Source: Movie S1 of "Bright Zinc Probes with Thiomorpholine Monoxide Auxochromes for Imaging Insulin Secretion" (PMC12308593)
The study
The authors make a series of red fluorescent zinc probes (PKZnBR) and test them as sensors for insulin secretion. Insulin is stored with Zn2+ in the granules of pancreatic β-cells and the two are released together, so a zinc probe in the medium can report secretion.

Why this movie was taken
It tests one probe, PKZnBR-3, in living tissue. An intact mouse islet was kept in 3 mM glucose with the probe for about 15 min, then stimulated with 18.2 mM glucose at 37 °C, with 10 µM probe in the bath. The probe is meant to stay outside the cells and fluoresces more when it binds Zn2+. Single spinning-disc confocal view, 60× oil objective, about one image per second. Colour runs from black through red to yellow-white as the signal gets brighter. The printed clock is in seconds, 138 s to 498 s in the usable frames; whether its zero is the moment of glucose addition is not stated. Scale bar 10 µm.

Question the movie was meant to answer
Where and when does zinc probe signal appear in an islet under high glucose, what form does it take, and how long does each signal last?

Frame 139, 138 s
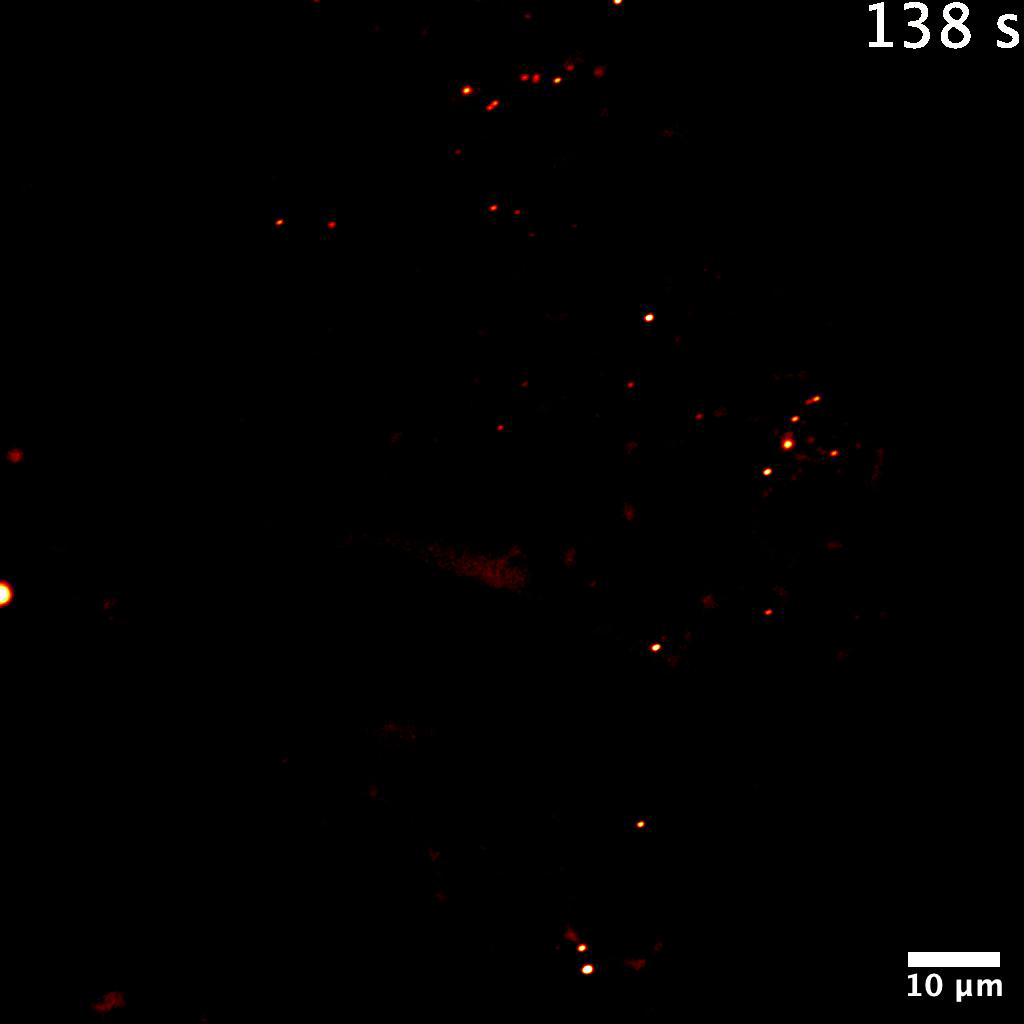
The mouse islet is a compact ball of endocrine cells, mostly β-cells, threaded by narrow intercellular spaces and capillary channels. β-cells store insulin crystallised with Zn2+ in granules. When glucose rises, its metabolism raises ATP, closes K-ATP channels and depolarises the membrane; Ca2+ then enters and drives granule fusion, which releases insulin and Zn2+ together. PKZnBR-3 in the bath should brighten where that Zn2+ emerges, so the experiment asks where in the tissue release occurs and how long the zinc stays before it diffuses away. The signal reports zinc, and insulin only by inference.

At 138 s the islet shows no widespread zinc signal. Most of the tissue is dark, so cell outlines cannot be seen, as expected if the probe is dim without zinc and largely excluded from cells. Scattered compact spots, about a micrometre or less across, could be fresh release sites, but also probe taken up into endosomes or lysosomes, or stuck to debris or dead cells; only their persistence will tell. Deeper in the tissue, a faint tapering patch nearly 20 µm long is too large for one granule. It may be zinc collecting in a space between cells, or weak probe signal in a single elongated or damaged cell. How long after glucose addition this is remains unknown.

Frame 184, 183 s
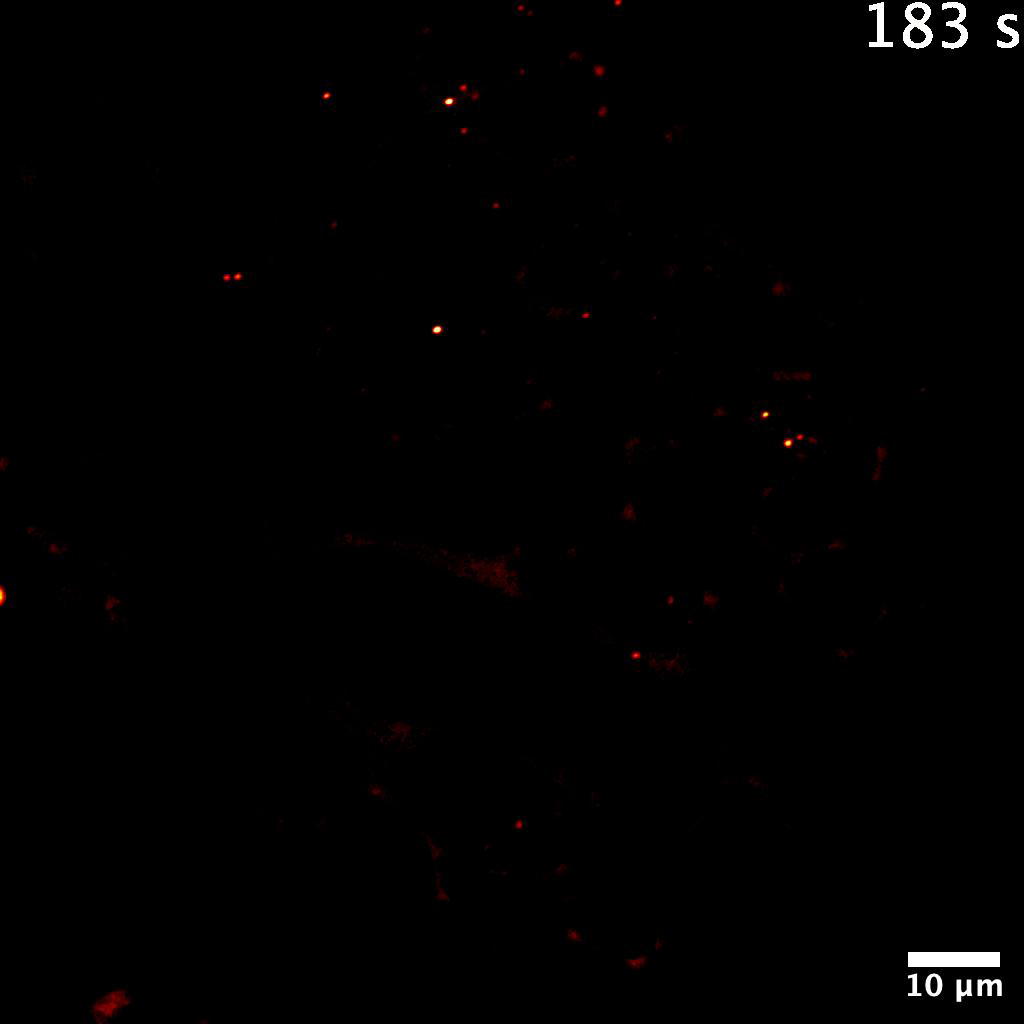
The islet is producing brief, local zinc signals rather than a tissue-wide wave. Most bright spots present at 138 s are gone within about 8 s, and others appear elsewhere, which fits separate granule fusions and argues against stuck debris or lysosomal probe for most of them. Activity also clusters: at 156–160 s more than a dozen spots light up in one patch at the upper side of the islet and are largely gone by 165 s, perhaps one cell or a few neighbours sharing a Ca2+ rise. The right-hand cluster flares again around 168–176 s, with one spot there persisting, dimmer, throughout.

Free zinc from one granule should disperse in well under a second, so longer signals, such as one in the lower right that lights at 156 s, fades in place and is still visible at 183 s, probably need slow crystal dissolution, a confining cleft or retained probe. Mobile labelled vesicles or particles could mimic some of this turnover. The tapering patch changes little, so it looks like standing probe signal, not fresh release. A blob outside the active tissue brightens about threefold, so probe signal can build up without local release. Spot number shows no steady rise.

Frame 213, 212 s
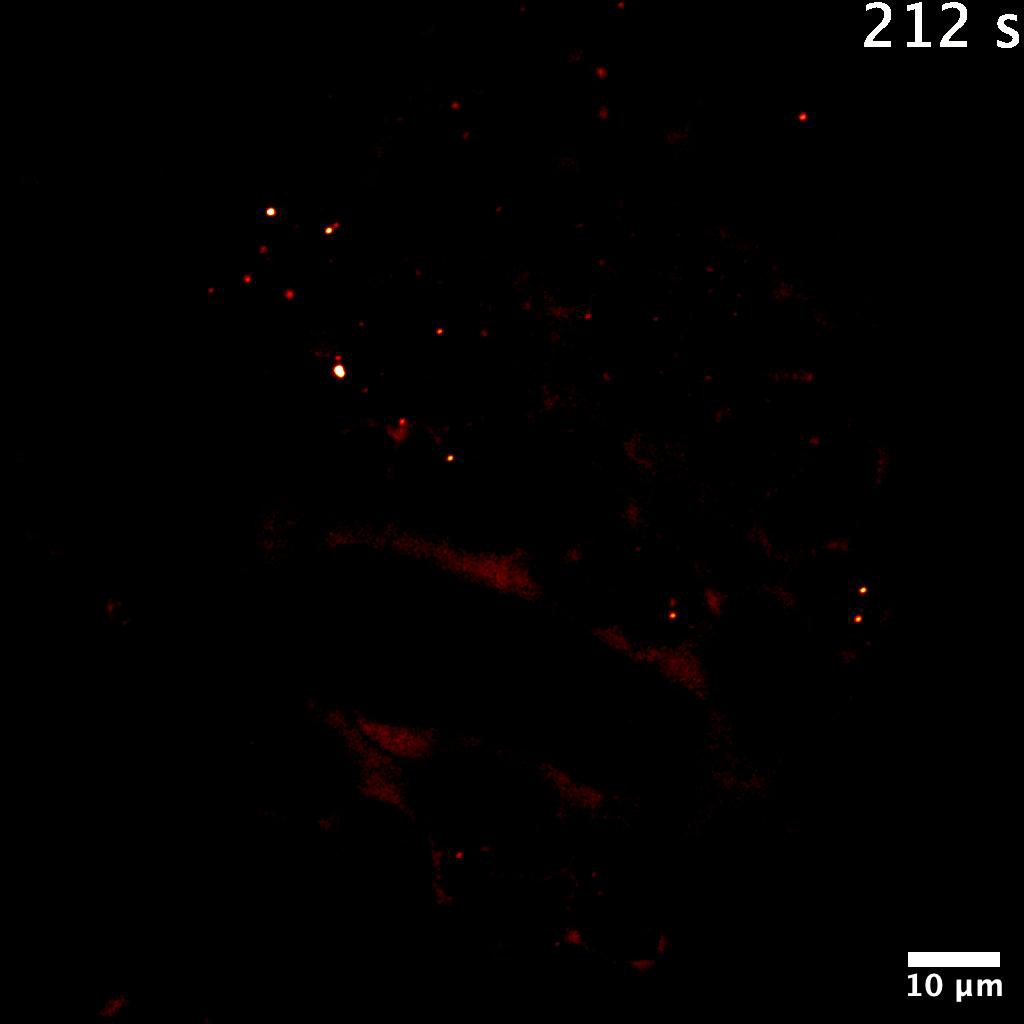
The islet keeps releasing zinc in brief, shifting clusters. A group at the upper right flares at 188 s and is nearly gone by 193 s. Another, of about eight to ten sites, lights at the upper left by 200 s and has thinned to a few by 204–207 s; that region is active again at 212 s, probably because neighbouring β-cells take turns firing Ca2+-driven bursts. Most spots last only seconds, but one in the upper middle fades in place over about 29 s, suggesting slowly dissolving granule cargo or trapped probe.

A second kind of signal now appears: diffuse wedges brighten between 195 and 198 s, tapering between large dark bodies. Their shape fits interstitial or perivascular space, where zinc from many fusions could pool. However, they appear within about 3 s, just as a blob outside the spot field dims, and the wedges and outside blobs then dim together at 209–211 s and return within a single second at 212 s. Such abrupt joint changes fit a shift of focus or detection better than zinc accumulating and clearing. Probe seeping in could still contribute, but pooled zinc is not supported by these steps.

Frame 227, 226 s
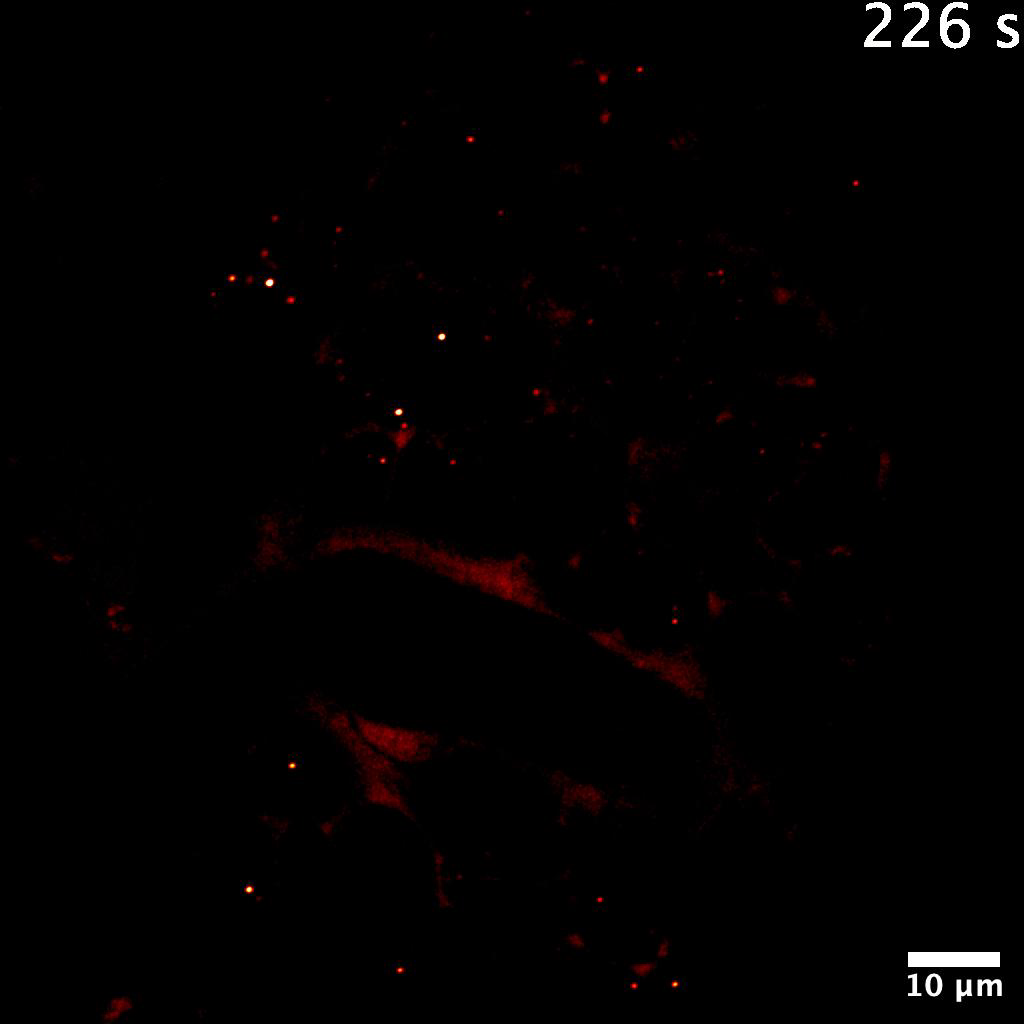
A group of roughly ten release sites fires almost together at the right side of the islet: one faint spot at 214 s becomes three sites by 216 s and about ten at 217 s, and all but one or two are dark or dim by 219 s. The group spans about 10 µm, close to the width of one β-cell, so a single cell's Ca2+ burst fusing many docked granules is a likely cause. In other work gap junctions synchronise β-cells, but no islet-wide volley accompanies this burst.

Zinc lingers longer elsewhere. A bright upper-left spot declines over roughly 12 s, and one at the lower left, present by 217 s, dims but remains at 226 s. These slower decays could reflect slow cargo dissolution or confinement. One upper-middle spot dims, then rebrightens in place, perhaps through repeated release.

The diffuse wedges strengthen clearly, the lower-left one by more than half and the long one above the dark body several-fold, but blobs outside the active tissue strengthen too, which favours probe entry or a focus change over pooled zinc.

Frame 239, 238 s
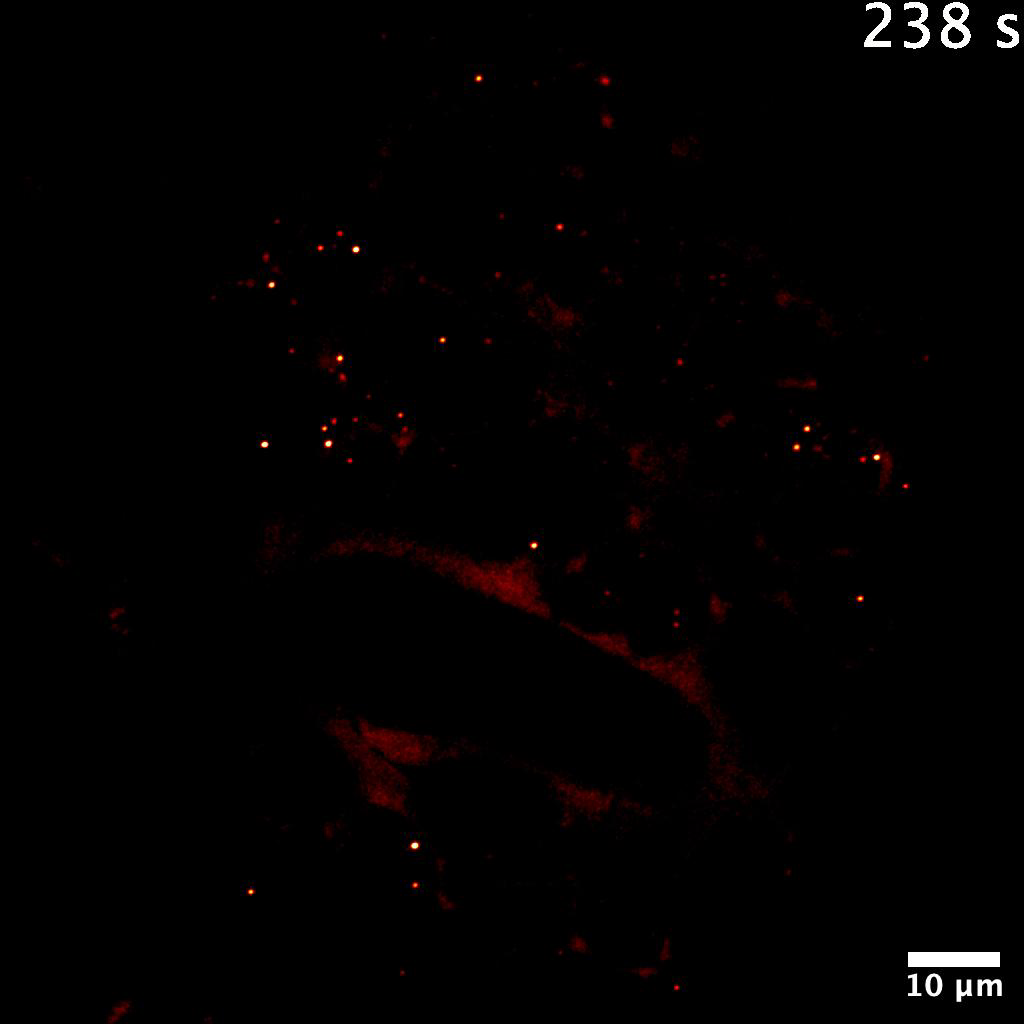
Different parts of the islet take turns releasing zinc. At the top edge, a row of sites about 14 µm long lights up by 230 s, extends along the edge by 232 s and is mostly spent by 236 s. Its linear layout suggests fusions along one cell border or cleft. The right side then adds sites over 232–238 s. On the left, half a dozen appear between 236 and 238 s, probably when another β-cell or small group fired.

Neighbouring sites clear zinc at different rates. Two spots a few micrometres apart are both bright at 234 s, but by 238 s one has dimmed while the other has not. Focus or bath changes would affect both, so the difference is probably local: cargo dissolution, fusion pore opening or confinement. The lower-left spot has now lasted about 21 s.

The long dark body bordered by the wedges shows no release sites, so it may be a vessel or non-β tissue. The long wedge above it brightens steadily through these bursts, but the lower-left wedge does not, and some blobs outside the active tissue gain as well. A rise in one wedge only, without steps at the bursts, gives no clear support for pooled zinc.

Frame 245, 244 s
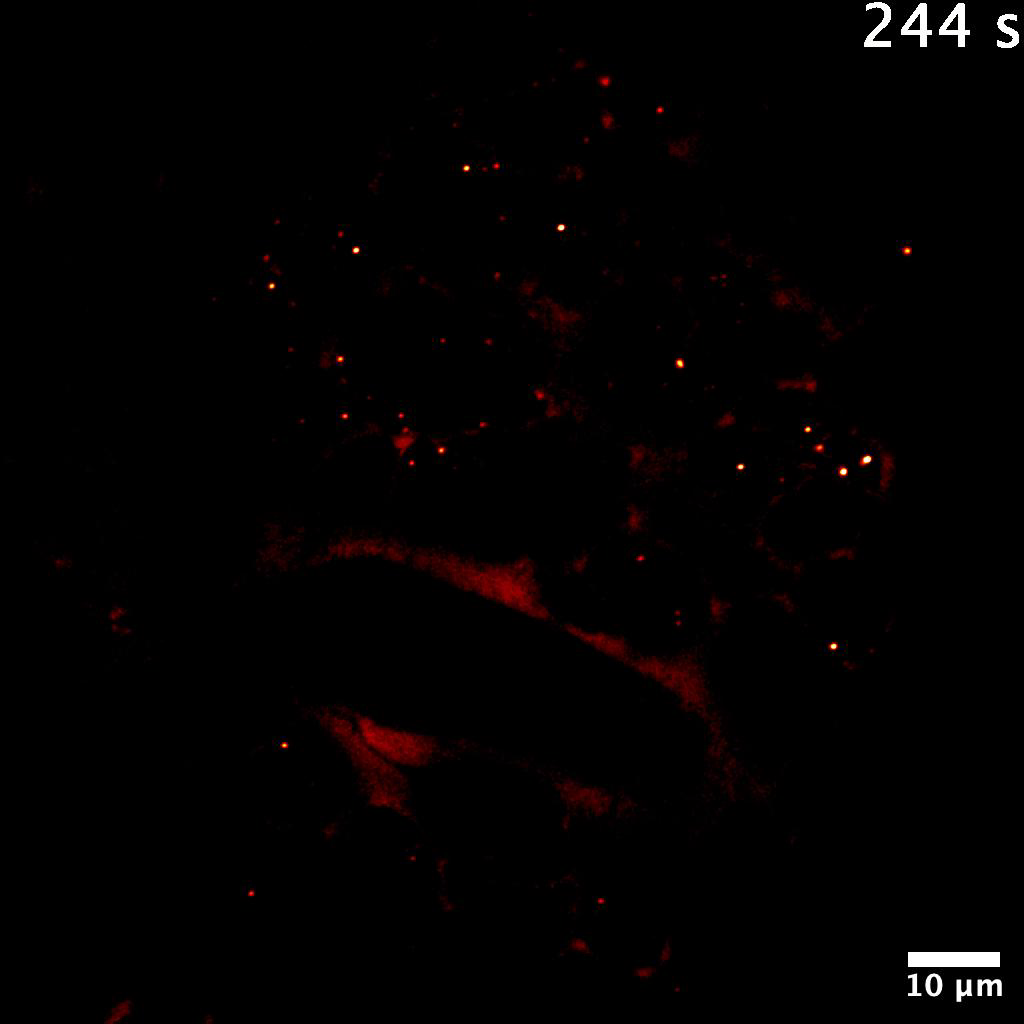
The islet keeps release going by relighting active regions at fresh sites. On the left, the group that began at 236–238 s grows at 239 s and fades through 241 s, then new spots light among the old ones at 242–243 s, one within about 1 µm of a spent site. The right-hand group gains sites to a peak near 242 s and is still bright at 244 s. One member persists throughout while its neighbours change, so the region probably stays active by fusing new granules as well as retaining zinc at older sites.

Single sites vary widely. A spot beside the long wedge collapses from bright to barely visible in 1 s, and one slightly farther right flares at 242 s and is faint by 244 s, which fits quick dispersal. The lower-left spot has lasted about 27 s, though dimmer. A faint site in the upper right flares in place at 243 s, suggesting repeated release or renewed emptying of one granule.

The long wedge goes on brightening by about half, smoothly and with no step at the collapsing spot beside it, while the lower-left wedge mostly fluctuates. Slow pooling next to the active left side is possible, but probe entry or a drifting focus fits such uneven filling as well.

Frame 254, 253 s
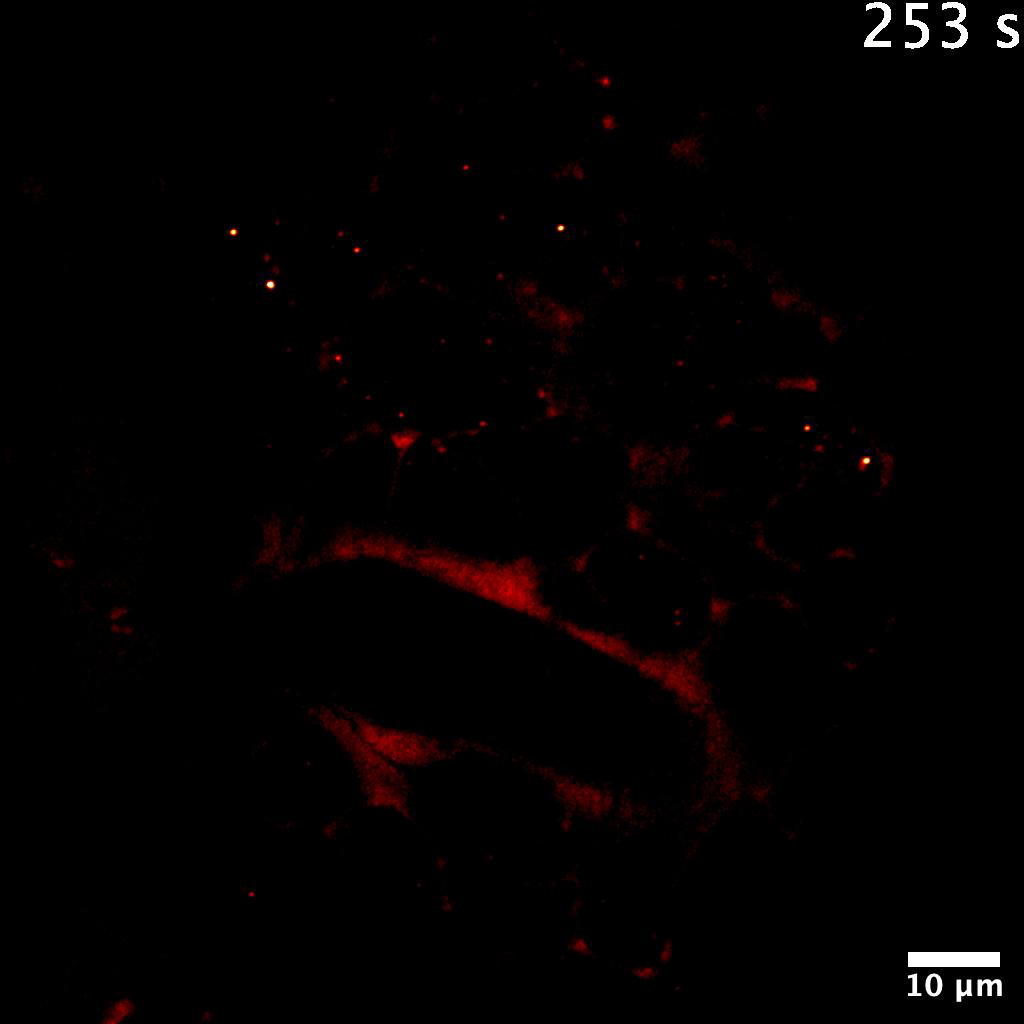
The islet's release activity thins out over this interval, leaving small groups of sites that fire and clear. Near the long wedge, a close pair and two other sites have appeared by 246 s; the pair is faint at 248 s and gone by 250 s. On the left, a cluster of about three lights up at 248 s and is largely spent by 252 s, while the right-hand group has shrunk to two persistent members.

One of the 246 s sites lies at the tip of a thin line running about 7 µm from a small triangular patch. That layout suggests a cleft between two cells opening into a junction where several meet, so this granule probably emptied into intercellular space. The line outlasts the spot, as confined zinc or standing probe would.

A dimmed upper-left site rebrightens at 253 s beside a new one, so the lull is not complete. The wedges are fuller at 253 s despite fewer release sites, the long one most of all, which favours probe entry or a focus change over recent zinc, although slow pooling cannot be excluded.

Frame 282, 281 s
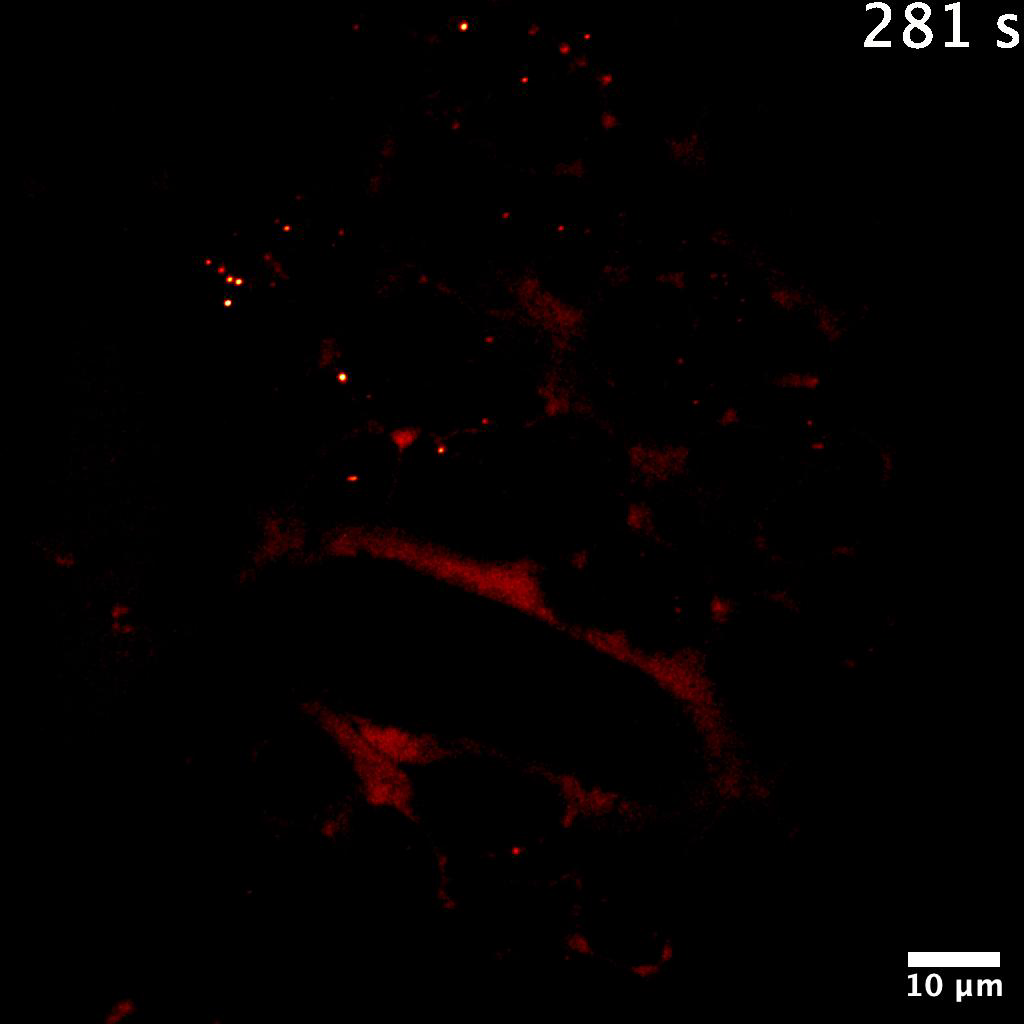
The islet leaves the lull at 253 s and resumes release in separate bursts. By 260–262 s the left side has fired a cluster, a string of about five sites has lit near the top, and isolated sites have appeared at the upper right and just above the long wedge. The string and the isolated sites are gone or nearly so by 267 s. These scattered groups still suggest that individual β-cells or small groups fire their own Ca2+-driven bursts, and another round follows at 274–278 s at the top, upper left and right.

Three left-hand sites, evenly spaced over about 7 µm, light together at 261–262 s but clear at very different rates. One is nearly dark by 268 s, the middle one fades by 274–275 s, and the third is still close to its full brightness at 281 s. This strengthens the case for local control by cargo dissolution, pore opening or confinement; a plateau this long also fits repeated release or trapped probe.

The long-lived right-hand site fades gradually and finally disappears between 278 and 281 s, so its zinc was not permanently held. By 281 s an upper-left site present at 276 s has gained several neighbours. The wedges show no joint gain despite these bursts, leaving zinc pooling unsupported.

